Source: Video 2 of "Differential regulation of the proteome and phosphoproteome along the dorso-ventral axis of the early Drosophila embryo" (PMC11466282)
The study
The authors compare proteins and phosphosites between dorsal, lateral and ventral cell populations of the early Drosophila embryo, then test what microtubules do in each region by injecting Colcemid, which depolymerises them.

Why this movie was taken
It covers the lateral side, in the region of the cephalic furrow. Living embryos were injected with water (control, top) or Colcemid (bottom). Green is cell membrane (EGFP-CaaX); magenta is nuclei (histone H2Av-mRFP1). Each panel appears to be a Z re-slice, a side view of the cell layer, probably with the embryo surface at the top (not labelled). The printed clock runs from -29 to 10 min, about 1 min per distinct frame; in the paper, time 0 is the onset of gastrulation. Scale bar 10 µm.

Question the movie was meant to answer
How do nuclear position, cell shape and tissue shape on the lateral side compare over time between water-injected and Colcemid-injected embryos?

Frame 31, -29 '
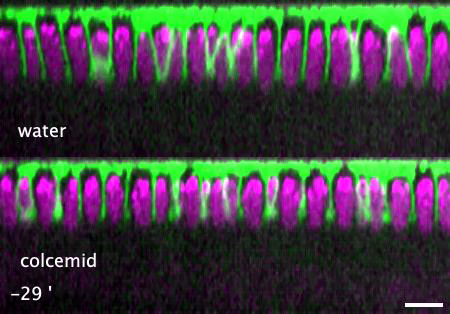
The lateral blastoderm is a single sheet of nuclei being partitioned into cells. After thirteen syncytial divisions, the *Drosophila* embryo cellularises: plasma membrane grows inward between neighbouring nuclei, with yolk-rich cytoplasm still open beneath. From other work, apical centrosomes organise a microtubule basket around each nucleus that helps position and elongate it and carries membrane traffic for furrow growth. Gastrulation then reshapes the sheet, with the cephalic furrow folding in this region. Colcemid removes microtubules, testing whether lateral cells need them to hold nuclei in place, keep their columnar shape and fold.

Both embryos now appear to be in mid-cellularisation. EGFP-CaaX marks a dense apical membrane layer, probably rich in microvillar folds, and furrows reaching roughly the base of the nuclei, with no closed basal ends resolved. V-shaped membranes are probably furrows cut obliquely by the re-slice. The nuclei stand in one apical row, already elongated, and their bright H2Av caps probably reflect centromeric heterochromatin clustered apically. The Colcemid furrows reach slightly less deep and its nuclei look a little shorter and less evenly spaced, which could be an early drug effect or a small difference in staging. Nuclear row and tissue surface are otherwise flat in both, so no major defect has appeared.

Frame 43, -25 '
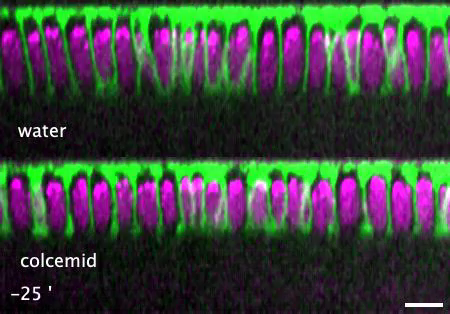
Both embryos are still partitioning lateral nuclei into cells, and the furrows grow at similar speed with or without Colcemid. At -29 min many nuclei still protruded below the furrow tips; now the membrane reaches slightly past their bases in both embryos, an advance of roughly 3 µm in 4 min. The nuclei barely move basally, so the furrows are growing past a nearly stationary row.

In other work, disrupting microtubules early impairs furrow growth, because they help deliver membrane. Continued growth here suggests that membrane already stored in apical folds, together with actomyosin at the furrow canals, can sustain this stage, or that some microtubules survive. The movie cannot separate these.

The Colcemid furrows often end in broader basal swellings, probably widened furrow canals or membranes cut obliquely. Some H2Av caps there look split into spots, but changing slice position could cause that. Colcemid nuclei remain shorter yet apical, and both tissue surfaces stay flat.

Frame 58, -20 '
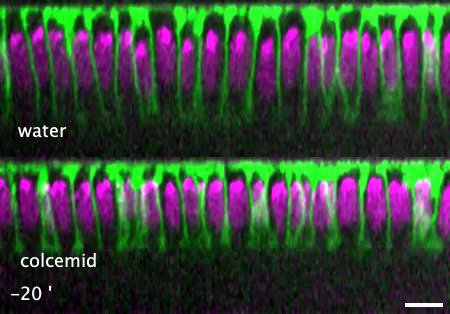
Furrow growth now widens a gap that was already there. Water-injected cells extend their lateral membranes about 7 µm in 5 min, Colcemid-injected cells only about 3-4 µm. The control rate fits the faster late phase of cellularisation known from other work. Colcemid furrows, however, now stand about 24 µm deep, where the control stood at -25 min, and the control itself needed about 4 min to cross the same 3 µm. The Colcemid embryo is therefore mostly 4-5 min behind on a similar course, as it was at the first frame, and its furrows are at most slightly slower. That offset could be an early drug effect or simply staging; inhibitor studies find microtubules essential for early but not late membrane growth (PMC4011086).

The EGFP-CaaX apical layer becomes thinner and more scalloped, especially in the control, consistent with apical folds being unfolded into lateral membrane.

Control nuclei begin to stagger: some sink 1–3 µm, leaving more cytoplasm above them, while neighbours stay high. Colcemid nuclei remain shorter and close beneath the apical membrane, suggesting that microtubules help nuclei move basally or lengthen. In both embryos, membrane now outruns the nuclei, opening a nucleus-free basal zone that is deeper in the control. The Colcemid furrow ends stay broad, and both surfaces remain flat.

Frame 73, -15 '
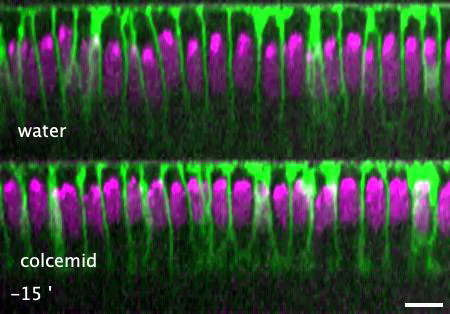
Colcemid-injected cells now speed up their furrow growth, so losing microtubules (or an initial staging difference) has delayed cellularisation rather than stopped it. Their broad furrow ends advance about 6 µm in 5 min, to roughly 28 µm deep, close to the depth of the control furrows at -20 min. Their EGFP-CaaX apical layer also thins, consistent with stored folds being drawn into lateral membrane. Control furrows extend too, but their tips fade with depth, so their speed cannot be measured.

Nuclear position does not catch up in the same way. Control nuclei sink about another 1 µm, widening the cytoplasm above them to about 6–11 µm. Colcemid nuclei stay only 4–6 µm below the surface and shorter. At similar furrow depth, control nuclei already sat lower, so delay alone does not explain this; microtubules probably help push nuclei basally or elongate them. Both surfaces remain flat, with no cephalic furrow.

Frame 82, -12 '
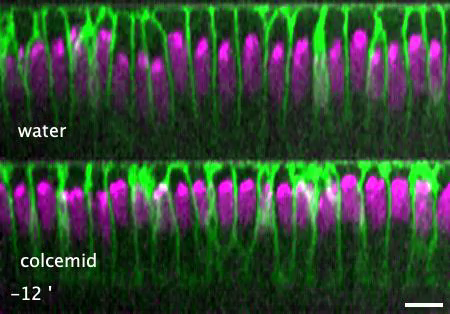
Control nuclei now sink unevenly: three adjacent nuclei drop about 2–3 µm together, their H2Av caps reaching roughly 14–15 µm below the surface, while nuclei beside them stay high. In other work, cephalic-furrow initiator cells move their nuclei basally before the tissue bends, so this cluster might mark them. With no indentation or clear cell shortening, it could equally be the ordinary stagger of crowded columnar cells.

Colcemid nuclei hold their shallow positions and shorter shape, which strengthens the case that microtubules support basal movement. Their furrows still advance about 1 µm/min to roughly 32 µm, so the nucleus-free basal zone deepens by membrane growth alone.

The control apical EGFP-CaaX layer is now nearly used up, while thick patches persist under Colcemid. Colcemid's remaining store resembles the control's of about 4-5 min earlier, so its later stage is enough to explain this without slower membrane use. In both embryos, cells drift the same way along the sheet, farther at one end than the other. This mild in-plane compression or bulk flow is therefore not abolished by Colcemid. Both surfaces stay flat.

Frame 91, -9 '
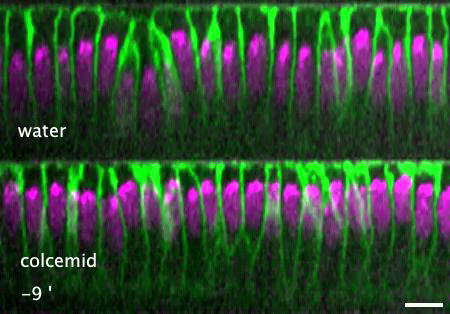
A small group of control cells now behaves like cephalic-furrow initiators. The adjacent nuclei that had started to sink drop another 3–4 µm in 3 min, their H2Av caps reaching about 18 µm deep, while flanking nuclei remain several micrometres higher. Above them, EGFP-CaaX membranes lean together and the apical surface seems to dip slightly, so this is now more likely early folding than the ordinary stagger I left open earlier. Oblique slicing could exaggerate the tilt, and one nucleus of the group is no longer clear in this section. In other work, initiator cells shorten by lateral myosin contractility (PMC12527948); myosin is not labelled here, and shortening cannot be judged because the cell bases are faint.

Colcemid-treated cells show no comparable group: most nuclei stay about 5–7 µm below a flat surface, and thick apical membrane patches persist. One nucleus lies about 9 µm deep, a few micrometres below its neighbours, which could be stagger or the first sign of an initiator. Without microtubules, initiation may be blocked or only late. Both sheets keep drifting the same way, so drift alone does not explain the control's local change.

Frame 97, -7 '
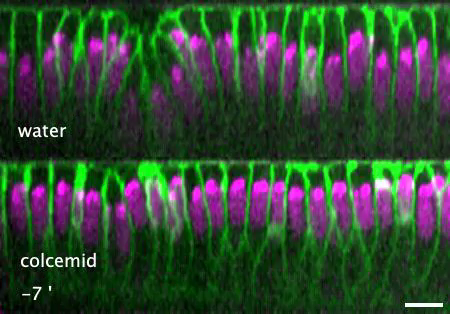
The control sheet now folds: the initiator cells pull their apical surface inward, making a clear cephalic-furrow cleft about 6 µm deep. Their nuclei sink another 4 µm or so in 2 min, with tops near 22 µm, and the flanking cells are drawn in. Their membranes tilt toward the cleft, their apices round into shoulders, and the nuclei on either side come about 3 µm closer. A neighbouring nucleus also lies deep, probably as its cell joins the fold. In other work, apicobasal tension shortens the initiators and pulls neighbours over the edge; here their faint bases still hide any shortening.

Under Colcemid the surface stays flat and most nuclei remain shallow. However, the one nucleus that already lay deeper than its neighbours has sunk about 2 µm more, to about 11-12 µm, beneath arched membranes. This could be a delayed initiator, or just stagger; nuclear sinking may be impaired rather than abolished.

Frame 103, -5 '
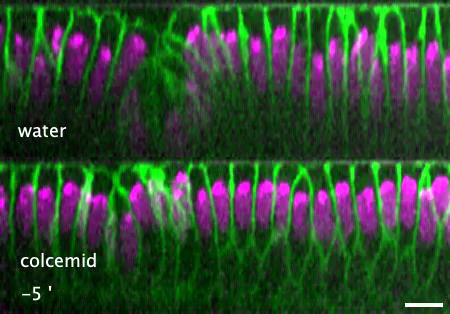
The control embryo's cephalic furrow deepens steadily: one of its two deepest nuclei sinks about 3 µm per minute, its top now near 27-28 µm, while the other fades at about 22-26 µm and cannot be shown to descend. As the initiators are drawn in, neighbouring cells follow. A tilted nucleus on one wall drops about 3 µm, and the cell membranes fan inward beneath the cleft. Cells on one side travel about 4 µm along the sheet, while those farther out on the other side move only about 2 µm the same way, so the fold is probably taking up tissue unevenly. Crowded, obliquely cut membranes hide its exact tip and any initiator shortening.

Under Colcemid, the single deep nucleus sinks another 2–3 µm, to about 14 µm, and membranes above it now converge beneath the surface, where there may be a slight dip. This favours a delayed, weak initiator over ordinary stagger, though one cell is thin evidence. Its neighbours stay shallow, so microtubule loss still limits nuclear descent across the sheet. Some thick apical EGFP-CaaX patches thin, probably as stored membrane is used.

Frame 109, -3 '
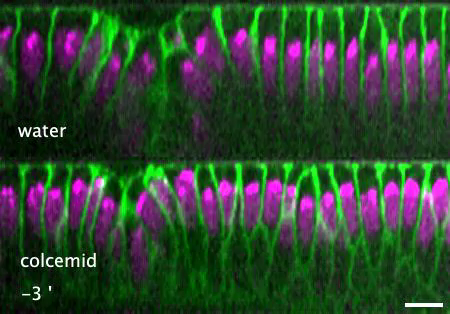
The control furrow now widens more than it visibly deepens, as flanking cells join the fold. The cleft roughly doubles to about 20 µm across, yet its visible floor stays around 6–7 µm deep. On one wall, the nearest nucleus drops about 4–5 µm and its outer neighbour about 2 µm. This falling gradient fits initiators pulling on their neighbours through adhesion, though a shift in section could contribute to the broadening. The deepest nuclei fade with depth, so their descent can no longer be measured.

Colcemid-treated cells now start a shallow fold of their own. The sunken nucleus descends about 2 µm per minute to roughly 17 µm, the apical surface above it dips a few micrometres, and flanking cells lean inward. This resembles the control at about -9 to -8 min, so initiation is now better explained as delayed, not blocked. Actomyosin probably supplies the pulling force despite microtubule loss, although residual microtubules remain possible. Nuclei farther away stay shallow and short.

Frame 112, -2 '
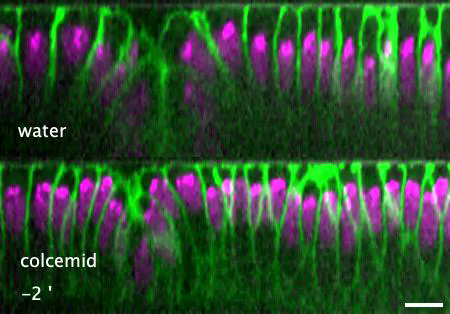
The control furrow now invaginates: flanking cells roll over the edge, and the broad basin of a minute ago narrows into a deep cleft. Rounded apical shoulders face each other about 8 µm apart instead of roughly 20 µm, and below them the EGFP-CaaX membranes converge into a vertical seam starting about 10–15 µm down, probably the apposed fold walls. The first nucleus on one wall sinks about 6 µm and the next moves in over it. Cells on both sides travel about 2–4 µm toward the cleft, less farther out, so the fold now draws in tissue from both sides rather than simply riding the earlier drift. The initiators probably keep pulling, but their bases remain too faint to show shortening.

Under Colcemid, the sunken nucleus descends another 2 µm or so, to about 19 µm, and a flanking nucleus drops about 4 µm and tilts. The fold is recruiting neighbours, although its surface dip stays shallow and distant nuclei remain high. This supports delayed, weaker folding.

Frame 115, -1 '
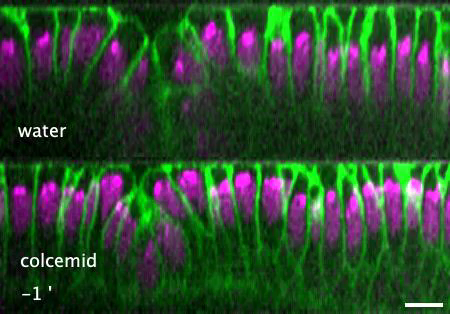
The control furrow keeps taking in tissue by rolling cells over its edges. The cells that formed the shoulders a minute ago now line the walls, which slope inward and nearly meet about 9 µm down. Nuclei on both sides move about 3–5 µm toward the cleft, those farther out only 1–2 µm. On one wall the two nearest nuclei also sink about 4 µm, while on the other they mainly slide inward, so recruitment is uneven.

Under Colcemid, folding spreads to neighbouring cells: their apices now round into facing shoulders around a narrow notch about 5 µm deep, above a dense knot of converging membrane. The deepest nucleus barely descends, while a tilted neighbour sinks about 2 µm. Pulling is therefore still transmitted between cells with microtubules disrupted, probably by actomyosin and adhesion.

In both embryos only isolated thick apical EGFP-CaaX patches remain between thin apices, so the apical membrane store is now largely spent with or without microtubules.

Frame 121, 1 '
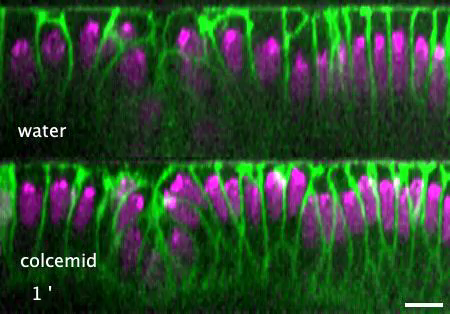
The control furrow closes over its mouth as more cells roll inside. Facing shoulders come to about 4 µm apart near the surface, from roughly 17 µm two minutes ago, and their cells bulge toward each other. The nearest surface nuclei move about 5–7 µm toward the cleft, the next one on one side about 4 µm and cells farther out less. One wall nucleus meanwhile sinks about 11 µm, so cells now descend as successors replace them at the rim. Tension transmitted through adhesion probably pulls them in, perhaps aided by in-plane pushing from the surrounding sheet.

The Colcemid fold also progresses internally. One flanking nucleus drops about 7 µm and its neighbours tilt and follow, leaving nuclei stacked on both sides of a dense membrane seam, with nearby apices leaning toward it. Its opening remains a narrow notch. Microtubule loss therefore seems to spare cell recruitment while delaying folding and possibly altering its shape. Distant Colcemid nuclei still mostly lie shallower than controls, so nuclear positioning remains affected even where folding does not act.

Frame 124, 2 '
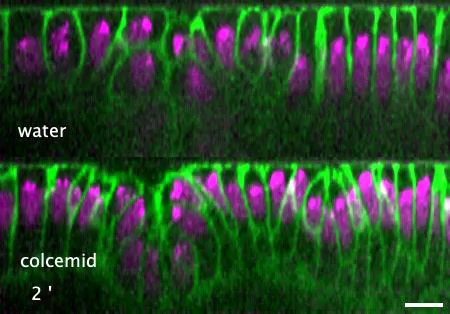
The control furrow seals its mouth: the facing shoulder cells, about 4 µm apart a minute ago, now almost touch, and their apposed membranes form a seam running inward. Shoulder nuclei close from both sides, by about 3-4 µm on one and 2 µm on the other. Wall nuclei sink little, so this minute mainly brings in new rim cells.

Under Colcemid, the narrow notch opens into a basin roughly 14 µm wide and 7-8 µm deep. Deep nuclei on the two walls sink another 2-3 µm, while outlying nuclei barely move sideways, so the initiators probably pull their immediate neighbours' apices down rather than drawing in distant tissue. This resembles the control at about -3 min, so I was premature to suggest an altered fold shape; delay explains it better.

One rounded control cell outside the fold shows patchier H2Av, possibly early chromosome condensation before mitosis, though one section cannot establish that.

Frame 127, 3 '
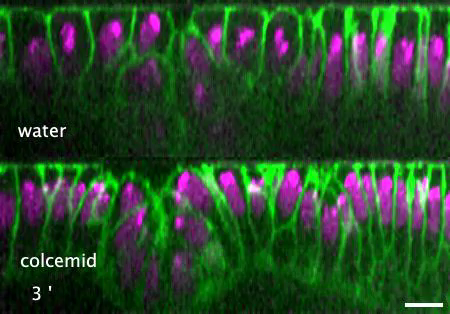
The control furrow keeps its walls together and still draws in tissue: the nearest surface nuclei move about 2–3 µm toward the seam from both sides, those farther out less, and a nucleus inside one wall sinks about 3 µm. Its rim is not fully sealed; a narrow notch about 5 µm deep remains over the seam.

Some control cells beside the fold now look as if they are entering mitosis. On both sides their H2Av has gathered into compact bright clumps with little nuclear haze around them, inside broad, rounded cells, while narrower cells farther away keep elongated interphase nuclei. Several cells changing together strengthens the condensation reading, although a shifted section could contribute. In wild-type embryos elsewhere, mitotic domains near this furrow appear about 7 min after it forms (PMC12527948), so the order here is normal; no spindle or separation is visible yet.

The Colcemid fold advances internally: its deepest nuclei sink about 4 µm while its opening barely deepens. Cells on one side now also shift about 2–4 µm toward it, so lateral recruitment has started, again resembling an earlier control stage.

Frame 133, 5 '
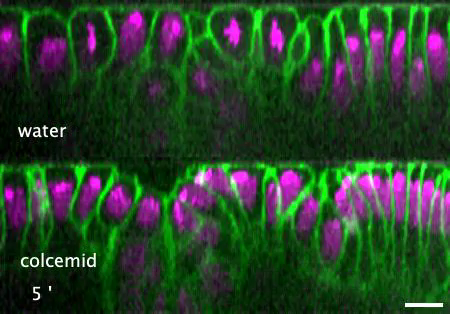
Control cells beside the furrow are now in mitosis, which confirms the condensation suspected earlier. In three rounded cells, one on one side and two on the other, H2Av has gathered into compact plates with no nuclear haze, and no chromosome separation is visible yet. The two narrowest plates stand roughly perpendicular to the surface, so their unlabelled spindles probably lie in the plane of the sheet. Nearby narrow cells stay in interphase, but the two just beyond the outer mitotic cell let their nuclei sink about 3–5 µm in the last minute, and the surface above them dips about 3 µm: a second depression starting where rounded cells may be squeezing them.

The control furrow stays nearly shut but still takes in tissue, unevenly: cells on one side move about 5–6 µm toward it, the mitotic cells opposite only 1–3 µm. One wall nucleus sinks about 6 µm.

The Colcemid fold widens to a basin about 20 µm across and 9 µm deep, and flanking nuclei slide in and sink several micrometres. It remains open, at a stage the control passed minutes ago. No Colcemid cell shows condensed chromosomes, so mitotic entry may be delayed too. Away from the fold, the deepest nucleus of a V-shaped group sinks about 4 µm beneath converging membranes. Its neighbours step down toward it from both sides, so a second buckle is likelier than a single crowded cell.

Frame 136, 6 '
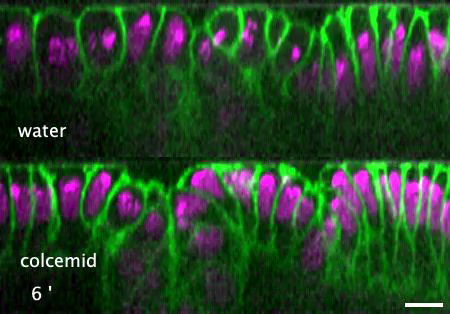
Control cells beside the furrow now start separating their chromosomes. In the mitotic cell on one side, the H2Av plate has split into two masses about 4 µm apart within one rounded outline, side by side along the sheet, as expected of anaphase on an in-plane spindle. Opposite, the plates also give way to smaller masses, but I cannot pair them confidently within cell outlines. A neighbouring nucleus becomes clumpy, probably condensing next. The furrow stays nearly shut, and its deeper wall nuclei fade.

Both embryos now buckle a second time, away from the furrow. In the control, the dip beyond the mitotic cells deepens past 5 µm, with an arched cell on its floor. Under Colcemid, the second buckle becomes a real surface notch, about 5-6 µm deep and 40 µm from the first; its deep nucleus sinks about 4 µm and flanking cells lean in. In other work about 78% of wild-type embryos form such an ectopic fold, and expanding mitotic cells usually precede it in furrow mutants (PMC12527948), so neither a late furrow nor microtubule loss is needed. Mitotic crowding fits the control; no rounded mitotic cells are seen beside the Colcemid notch, so other compression or local pulling is more likely there.

The first Colcemid basin narrows to roughly 12–14 µm as shoulder cells bulge inward. One rounded shoulder cell has patchy H2Av, possibly early condensation, but no Colcemid cell shows a plate.

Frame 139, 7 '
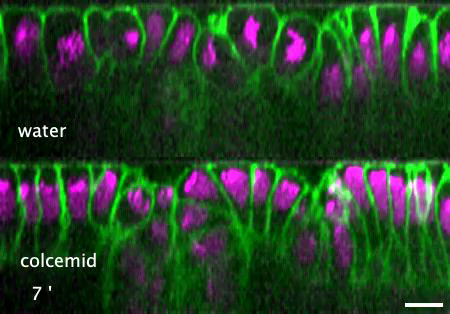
A control cell beside the furrow progresses from chromosome separation to probable early cytokinesis. It widens along the sheet from about 12 to 15 µm, its apical membrane notches midway, and one H2Av mass moves toward the far side. The sister mass is not clear in this section, so division is incomplete or unproven. The clumpy nucleus next to it turns granular, as expected of condensing chromosomes. Opposite, two rounded cells show large, unsplit H2Av masses, one curved, so the smaller masses I linked to separation there were more likely partial sections. The furrow walls stay apposed beneath a shallow rim notch, while the control's second dip becomes a deep, narrow groove beside the outer mitotic cell.

Under Colcemid, the second fold recruits another cell, whose nucleus apparently sinks about 5 µm, and its notch widens slightly. In the first fold, wall nuclei sink about 3 µm while the basin stays open. The rounded shoulder cell keeps patchy H2Av without clear progress. Metaphase plates need spindle microtubules, so their absence, which I cited earlier, cannot by itself show delayed mitotic entry; compact condensed chromosomes would be the fairer test.

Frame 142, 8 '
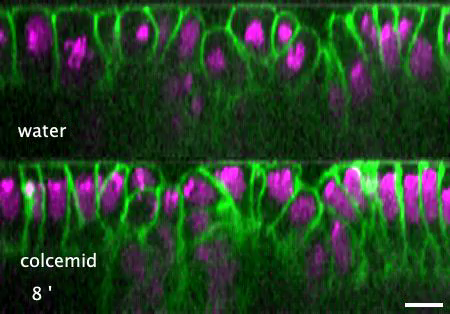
Control cells beside the furrow are completing division. The cell that had begun to notch now has a membrane running roughly 12 µm inward between two daughters; one holds a rounded H2Av mass, while its sister's chromosomes lie outside this section. Its neighbour's chromatin condenses into a compact, irregular cluster, as in prometaphase. Opposite, a small rounded cell with its own H2Av mass appears between the two mitotic cells. It is probably a new daughter, but I cannot tell whose.

The control furrow mouth keeps its shallow notch, now floored by an arched cell about 5-6 µm down. The separate groove beside the opposite mitotic cells stays deep, and a nucleus beneath it sinks about 4-5 µm, so cells there are being drawn or pushed inward; mitotic rounding may crowd them.

Under Colcemid, the second fold takes in a shoulder cell, which arches across the notch floor, and its deep nucleus sinks about 3 µm. The first basin narrows as shoulders approach. The rounded cell's H2Av leaves most of this section, so its mitotic state remains unresolved.

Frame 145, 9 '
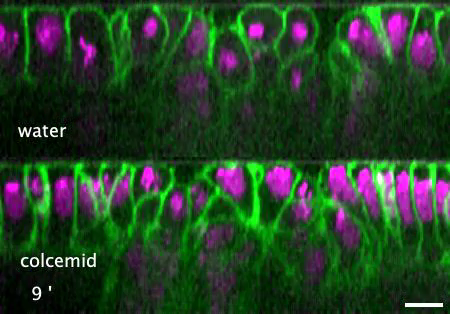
Control cells beside the furrow continue mitosis. The prometaphase cluster narrows to an irregular, tilted bar about 7 µm long, probably a plate forming as spindle microtubules align the chromosomes. On the opposite side, two compact H2Av masses move from about 8 to 11 µm apart, and each now occupies its own rounded cell with membrane between them. They are plausible sisters in late division, though the larger mass that lay beneath has left or changed section, so the pairing stays uncertain.

The secondary control groove now opens into a cleft about 5 µm wide and at least 10 µm deep. Its outer shoulder rounds, and the nearest nucleus moves about 3 µm inward, making true folding more likely than local crowding alone; expansion of the dividing cells may help push it.

Under Colcemid, both folds stay open. The first basin widens slightly, and the cell arching across the second notch loses its clear outline, so it may have sunk or left the section. No compact condensed chromosomes are evident, and distant nuclei remain shallow.

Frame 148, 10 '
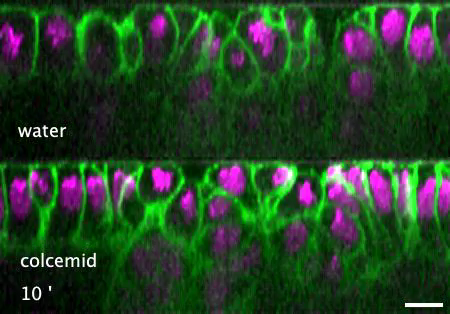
Two Colcemid-treated cells now appear to enter mitosis. The shoulder cell of the first fold rounds up to about 11 µm across, and its H2Av gathers into a compact, lobed mass with little nuclear haze, the fairer test I asked for earlier. A cell inside the second notch, clumpy a minute ago, now holds a similarly compact mass, though it is harder to outline. Comparable control cells looked condensed around 3 min, so mitotic entry is probably delayed rather than blocked, much as this embryo's furrowing and folding were. Neither forms a clear plate, as expected without a spindle, though one section at one moment cannot show arrest. Rounding also lets the shoulder cell bulge about 3–4 µm into the first basin, whose mouth narrows from roughly 8 to 6 µm; the second notch stays open.

Control mitosis spreads outward: two cells farther from the furrow now have irregular, clumped H2Av. The aligning cell's chromosomes and the proposed sister pair cannot be followed in this section. The secondary cleft persists, supporting a real fold.

Overall, microtubule loss is associated with shallower, shorter lateral nuclei and with late, still-open folds, but cells can still fold and pull in their neighbours.

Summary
Lateral blastoderm cells form as membrane grows inward between the nuclei. They then fold as a few initiators sink and pull in neighbours, probably by actomyosin tension carried through adhesions. The Colcemid embryo is about 4 min behind from the first frame (furrows about 17 versus 21 µm deep at -29 min) and 5–6 min behind by -15 min, on a similar growth course. Control nuclei sank into the columnar cells, while most Colcemid nuclei stayed shallow and shorter.

Control initiator nuclei dropped at -12 to -9 min, and a cleft formed by -7 min. Cells rolled over its rim, and its mouth nearly closed at 1–2 min, leaving a shallow notch. Rounded neighbours formed metaphase plates by 5 min and separated chromosomes at 6 min.

The Colcemid fold began clearly at -3 min, recruited neighbours, opened into a basin at 2–5 min and was still narrowing at 10 min. A second depression appeared in both embryos at 5–6 min: beside the control's mitotic cells, where it was a deep cleft by 8–9 min, and as a shallower notch under Colcemid.

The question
The movie answers this partly. Nuclear position is clearest: away from the fold, nuclei lie about 7–12 µm deep in the control at -1 min, but mostly 4–9 µm under Colcemid. Delay alone does not explain this: at matched furrow depth of about 30 µm (-20 versus -15 min), control nuclei already sat lower (about 7 versus 5 µm) and were longer (about 13 versus 11 µm). The same study's dorsal movie, where the two embryos' furrows keep nearly equal depth, also shows shallower Colcemid nuclei. Cell shape is answered less well: both embryos make tall cells that tilt and round, but faint control bases hide height and initiator shortening. Tissue shape differs mainly in timing (-9, -1 and 5 min): Colcemid folding starts about 6 min late and closes slowly. One embryo per condition, uncertain staging and no microtubule marker limit causal claims.

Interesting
1. Late folding may be inherited. The roughly 4 min lag present at -29 min grows to 5–6 min by -15 min, about the folding delay, and the dorsal Colcemid embryo shows no such lag, so staging may explain late onset better than weak force. Closure is slower beyond it: the control closed about 8 min after its cleft formed, while the Colcemid fold was still open 13 min after onset. Confidence is moderate; aligning many embryos by furrow depth, with a myosin reporter, would test it.

2. Both embryos make secondary folds at nearly the same time, although the Colcemid furrow is late. About 78% of wild-type embryos do so, and removing mitosis in *btd string* double mutants suppresses ectopic folds (PMC12527948). Expanding mitotic cells fit the control cleft; no mitotic cells were seen beside the Colcemid notch when it formed, so its cause is open. Volume imaging of mitotic domains with laser cuts in Colcemid embryos would test it.

3. Mitotic entry may also be late: chromatin looks condensed near 3 min in controls, but compact under Colcemid only at 10 min, in one or two cells. Much of this could be the same lag. Confidence is low because single sections miss cells; whole-volume imaging with a phospho-histone H3 or cyclin B reporter would test it.

